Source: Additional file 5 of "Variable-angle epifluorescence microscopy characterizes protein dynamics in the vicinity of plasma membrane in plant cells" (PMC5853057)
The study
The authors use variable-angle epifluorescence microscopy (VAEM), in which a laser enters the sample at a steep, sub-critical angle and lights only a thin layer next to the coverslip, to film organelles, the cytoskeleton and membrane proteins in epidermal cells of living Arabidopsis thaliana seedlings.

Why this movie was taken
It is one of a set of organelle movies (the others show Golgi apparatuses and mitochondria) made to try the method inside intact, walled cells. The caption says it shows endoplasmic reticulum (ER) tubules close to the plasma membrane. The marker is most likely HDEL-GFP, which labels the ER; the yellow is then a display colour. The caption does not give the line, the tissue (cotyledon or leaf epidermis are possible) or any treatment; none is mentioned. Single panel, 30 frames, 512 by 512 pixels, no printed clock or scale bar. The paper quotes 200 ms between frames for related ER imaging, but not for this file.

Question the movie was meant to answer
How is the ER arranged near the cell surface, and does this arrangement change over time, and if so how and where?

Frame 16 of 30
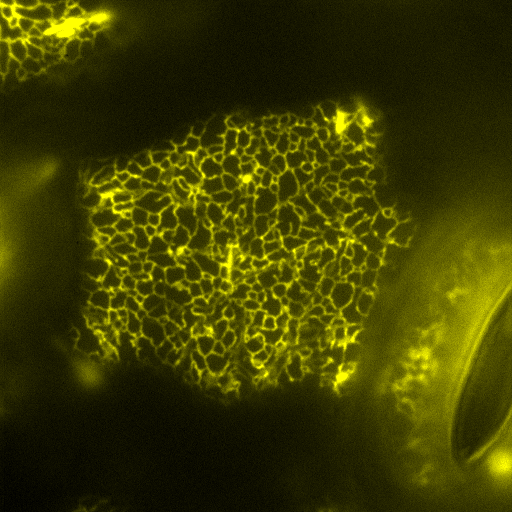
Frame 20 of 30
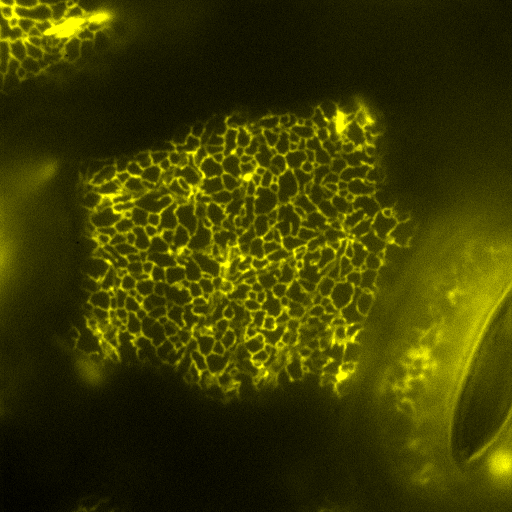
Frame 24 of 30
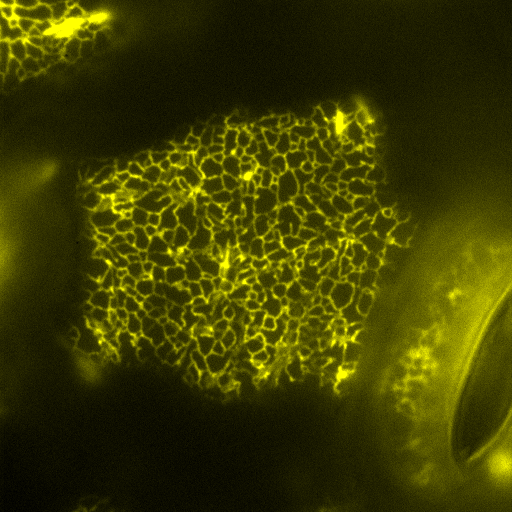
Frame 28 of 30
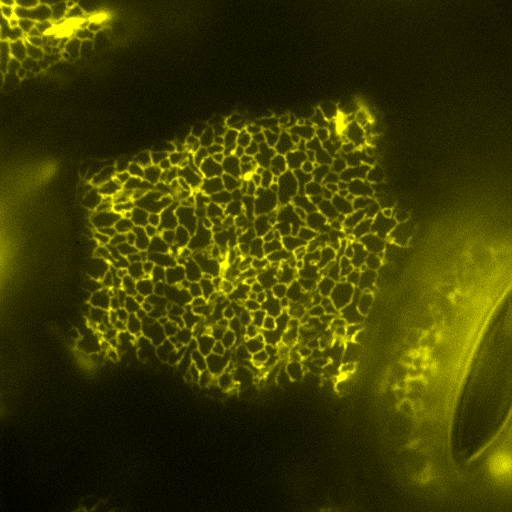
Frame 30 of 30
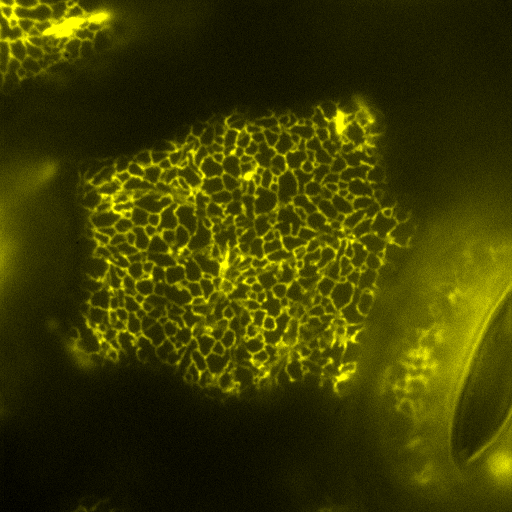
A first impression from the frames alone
The rod opens into a broad ribbon below a knot and spike instead of simply tilting or leaving. Seen: a sharp uniform rod until about frame 17 becomes, by frames 20-22, a thin line above, a bright knot at mid-length and a wider, fainter lower band; later the upper part sharpens and the knot brightens. Nearby tubules remain in focus. Known: ER bodies are described as rigid spindle-like compartments, which would not be expected to change into three different parts. Inference: the rod may be a rolled or edge-on ER sheet, a tubule bundle, or ER sheathing another elongated organelle, partly unrolling within a few frames. A tilting ER body with attached tubules is still possible.

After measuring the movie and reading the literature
Bright ER rod slides onto neighbouring ER tubule
In one plant cell, a bright rod of endoplasmic reticulum that seemed to open into a ribbon mostly slid sideways onto a tubule that was already there, while also dimming; what the rod is remains unknown.

This rests on one rod in one cell. Three tests the claim needs could not be run: depth, a marker for the rod's identity, and a second ER movie. One test came out against the simplest reading: the rod does not merely slide, it also dims.

The endoplasmic reticulum (ER) near the surface of this Arabidopsis cell is a polygonal net labelled with HDEL-GFP. A bright rod about 5 um long stands in the middle. The first reader saw it become a spike, a knot and a lower ribbon after frame 17, and suggested a rolled sheet was opening.

The three-part look is real; drift and splicing do not explain it. But the rod was already changing: a bright spot sits at its lower end in frames 4-5, and it then slides left by about 12 pixels, 1.7-1.9 um.

A polygon edge stands to its left, with a separate peak in 29 of 30 frames. The rod's lower half closes on it from 11 pixels at frame 14 to 4 at the end. The 'ribbon' begins as these two lines side by side: no filled sheet is needed between them in 7 of 7 frames where the test works (14-20). In frames 21-30 the lines are too close to tell, and frame 30 by itself fits a filled gap. The knot lies where the rod reaches a cross-tubule that was already there.

Sliding is not the whole story. From frame 19 the rod's lower half must dim to 0.62-0.80 of its earlier strength to fit the images, and its upper part thins to one tubule's width. Loss into depth, or passage of contents into neighbours, would both do this; saturation blocks a clean test, although the whole-window signal stays within 5%.

The authors pictured this rod. Fig. S1A shows rod, knot with spike, knot with radiating tubules, then ordinary network. They do not name it; their ER-body arrows point elsewhere. 

Lateral sliding of tubules to form junctions is established in plants (PMC4033215; also). I infer that a tubule bundle, or a thin ER body with attached tubules, slid onto its neighbour and dispersed or left the lit layer; the marker cannot separate these. Sheet unrolling is not supported where it can be tested and is undecided later. The time scale is uncertain because the legend's interval and labels conflict.

So: a well-noticed shape change, mainly ordinary. An unsaturated z-stack with PYK10 or NAI2 would settle what remains.

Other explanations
Unrolling or edge-on sheet (0.15 as main cause of the change). FOR: the lower window gains 20% by frames 28-30 with no overall loss; late frames are unresolved and frame 30 fits a fill of 95. AGAINST: one 'edge' of the ribbon was there from frame 1; no fill in 7 of 7 testable frames as the wide band first forms. 
ER body with attached tubules tilting or leaving (0.40 for identity; compatible with sliding). FOR: the rod dims to 0.62-0.80, the upper part thins to one tubule, the rod is gone in later Fig. S1A panels, and the authors arrow ER bodies in this cell. AGAINST: the whole-window signal does not fall, although saturated; the rod is about 5 x 0.7 um against about 10 x 1 um; the authors' arrows do not mark it. 
ER around a mitochondrion or other organelle (0.05). Mitochondria in their movie are mostly short, with a few longer chains; no dual label exists, so untested. 
Artefact (below 0.02). Drift 0.05 px or less, frame-to-frame difference steady at 6.2-6.4, neighbours unchanged. Display saturation exaggerates the knot.

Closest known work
Nearest: PMC4033215 (opened, passages read): plant ER tubules grow, shrink and undergo 'lateral sliding to form junctions', and tubules and cisternae interconvert. Same kind of motion; it does not single out a bright rod. 
PMC5853057 (source; opened): Fig. S1A pictures this same event without interpretation. 
PMC7094074 (opened, passages read): tubule remodelling by extension, retraction and sliding, usually about 0.3 um/s. 
PMC6395764 (opened, passages read): lateral wiggling of tubules and occasional translocation of an ER bolus. 
PMC13193348 (opened, passages read): tightly clustered tubule bundles/nets and tubular matrices with LNP1 overexpression; similar look, different cause. 
PMC3947992 (opened, passages read): ER bodies are rod-shaped, about 10 x 1 um, continuous with ER tubules. 
PMC8549183 (opened, passages read): ER bodies 5-10 um, movement quantified. 
Left as new: only the frame-by-frame description of this one event; no new kind of behaviour is shown.

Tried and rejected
Single-Gaussian width of the lower band: mixes two lines. Single-ribbon model: rms 35-45 in frames 14-17 against 4-6 for two lines, but close from frame 22 on, so it does not decide late frames. My first sheet-fill claim for frames 14-25 was too wide: the power test cut it to frames 14-20; fits allowing negative fill are unstable (errors up to hundreds), so not used. Pure superposition of unchanged rod and line: rejected from frame 19. Threshold shape of the rod jumps as attached tubules join the mask. Comparison with an author-arrowed ER body: its mask centre moves about 13 px between frames 1 and 13, but saturation and mask jumps leave deformation undecided. Total-signal conservation: too coarse. Not possible here: depth (no z-stack), identity (no PYK10, NAI2 or mitochondrial label), repetition (no second ER movie).

